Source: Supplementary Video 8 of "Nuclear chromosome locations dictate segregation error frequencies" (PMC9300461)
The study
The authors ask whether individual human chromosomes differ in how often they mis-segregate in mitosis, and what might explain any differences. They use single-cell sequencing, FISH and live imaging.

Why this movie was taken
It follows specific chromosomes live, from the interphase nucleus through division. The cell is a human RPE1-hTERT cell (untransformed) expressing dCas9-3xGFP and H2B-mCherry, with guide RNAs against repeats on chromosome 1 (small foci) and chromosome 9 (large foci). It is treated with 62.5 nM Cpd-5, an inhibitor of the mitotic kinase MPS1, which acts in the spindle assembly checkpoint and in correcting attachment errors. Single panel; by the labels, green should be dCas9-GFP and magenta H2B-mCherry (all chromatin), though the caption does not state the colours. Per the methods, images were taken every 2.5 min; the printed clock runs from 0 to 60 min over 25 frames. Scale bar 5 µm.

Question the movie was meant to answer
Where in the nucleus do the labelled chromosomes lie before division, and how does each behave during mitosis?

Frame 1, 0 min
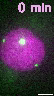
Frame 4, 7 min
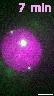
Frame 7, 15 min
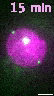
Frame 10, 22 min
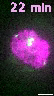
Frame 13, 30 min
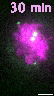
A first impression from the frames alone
The mis-segregating chromosome 1 locus starts level with the future plate, not behind a pole, and is left poleward only after breakdown. Frames: at 0-22 min the line joining the two chromosome 1 loci is within about 15° of perpendicular to the axis along which the chromatin separates at 35-37 min. At 22 min both loci are therefore only about 1 µm (my estimate) from the equator through the chromatin centre, at opposite ends. By 32 min one is still at the plate's end. The other has moved about 3 µm sideways while the plate formed away from it, so it lies roughly 6 µm off the plate toward one pole. Established: chromosomes behind a pole are slow to congress, and peripheral chromosomes can be carried poleward by dynein before they congress. Inference: in this cell the risk may come from an outward starting position plus an early poleward pull, or from the spindle forming off-centre, rather than from starting behind a pole. Two near-mirror starting positions had different outcomes, so radial position alone did not decide. The poles are unlabelled and the view is one plane.

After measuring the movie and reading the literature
Chromosome left off the plate; starting side uncertain
In one cell, one of two rim-positioned copies of chromosome 1 was left off the division plate; it probably began between the spindle poles, but the movie shows no poles, so a start behind a pole is not excluded.

The movie cannot settle the main claim, because the poles are unlabelled and the view is flat. What follows is one cell with two copies of chromosome 1.

Both copies begin at opposite rims of the nucleus. One ends at the end of the metaphase plate; the other stays off it. That ending holds. At 32 min the failing locus is 5.0 µm from the chromatin centroid and 5.7 µm from the bright plate along the anaphase axis (4.2 µm along the plate's own normal), while the other is at +0.7 to +1.5 µm. Neighbouring chromatin is just as far off, so this is not only a trailing arm. Source Figure 4d shows this cell and marks this locus as mis-segregating.

The starting geometry is partly right. The locus line is 87-89° to the anaphase axis at 0-5 min, 60-61° at 7-10 min and 80° at 22 min, so 'within 15° throughout' fails. At 22 min the failing locus is 1.3-2.7 µm from the equator, on its later pole's side, by the anaphase axis or by the chromatin band's own normal. About half of its later shift is the rest of the chromatin moving away; a poleward pull is not shown.

Is 'not behind a pole' safe? The class was judged with an axis measured about 13-15 min later. In the two pole-labelled movies I could read, the axis turned about 33° (Video 5, by eye) and 60° (Video 7). In Video 7 the same method clearly misplaces 1 of 4 marked chromosomes: it seems 1.0 µm from the equator but is 4.9 µm behind the pole. Video 7 is a U2OS cell without the inhibitor, and its marked chromosomes were chosen by the authors. Evidence the other way: Video 6 may show almost no turn, though one pole is uncertain; and in this cell the band normal at 22 min is already 53-57°, with the later turn in the wrong sense to hide a polar start. An axis of about 75-85° at breakdown would be needed, for the shorter pole separations seen elsewhere. I put a start between the poles at 70%.

Even so, the result is expected. The paper counts peripheral chromosomes between the poles and finds about half still mis-segregate under Cpd-5, against nearly nine in ten behind a pole, and fewer than half of peripheral chromosome 1 copies fail. Poleward movement before congression is described elsewhere. What is left as new is the path of two loci in one cell. Whether such chromosomes become polar after breakdown, and whether that causes the error, is untested.

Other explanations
1. Between-poles start, then active poleward pull and no congression: about 35%. For: 1.4-2.1 µm poleward in image coordinates; poleward motion after breakdown is a known phase. Against: drift uncorrected, no pole label, half the shift is the chromatin leaving; such motions were reported as modest in RPE1.
2. Between-poles start, with the plate forming off-centre and the chromosome left behind: about 35%. For: by 20-22 min bright chromatin is about 1.2-1.6 µm from the area centroid towards the later far side, and the chromatin centroid moves 1.5-1.8 µm away. Against: the offset is 0.8 µm at 25 min; bright H2B is not a spindle marker.
3. Start behind or beside a pole, hidden by spindle rotation or z: about 30%. For: axis turns of about 33° and 60° in Videos 5 and 7 and one clear misassignment. Against: the band normal at 22 min is 53-57°, the later turn in this cell (about 40° to 55°) is in the other sense, Video 6 may show almost no turn, and the Fig. 3e/3g stills show poles level throughout, though panels may have been rotated for display.
Cross-cutting: guide site far from the centromere, as the whole explanation: under 15%, since the neighbouring H2B clump is as far off. Noise or mis-tracking: under 3%.

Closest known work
Nearest: PMC9300461 (opened). Same cell in Fig. 4d; same class of event (peripheral chromosome between the poles that fails under Cpd-5) counted in Fig. 3h and Extended Data Fig. 6k. Left as new: only the measured axial path of two loci in this one cell.
PMC13258745 (passages read; eLife 2026): U2OS kinetochores tracked against both poles; peripheral ones move poleward and then congress; polar ones can stay polar when actomyosin is blocked. No MPS1 inhibition or chromosome identity in the passages read.
PMC9101661 (passages read; review): dynein-driven poleward transport of peripheral chromosomes; late-aligning polar chromosomes are error-prone.
PMC6406671 (abstract opening only): large chromosomes more prone to congression failure with impaired CENP-E.
PMC6504890 (passages read): live marked loci for sister resolution, not segregation fate.

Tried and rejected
Noise or mis-tracking: rejected. Offset due only to a trailing arm: rejected. Dim GFP patches as poles: identity unknown, weak evidence only. Chromatin band normal as breakdown axis: too round before 20 min; from 22 min stable across thresholds, kept as weak evidence. Half-spindle length measured in this cell: not possible. Drift correction: no fixed landmark. Guide target site: not found in passages read. Video 6 breakdown poles: looked again at frames 1-38, second pole still ambiguous.

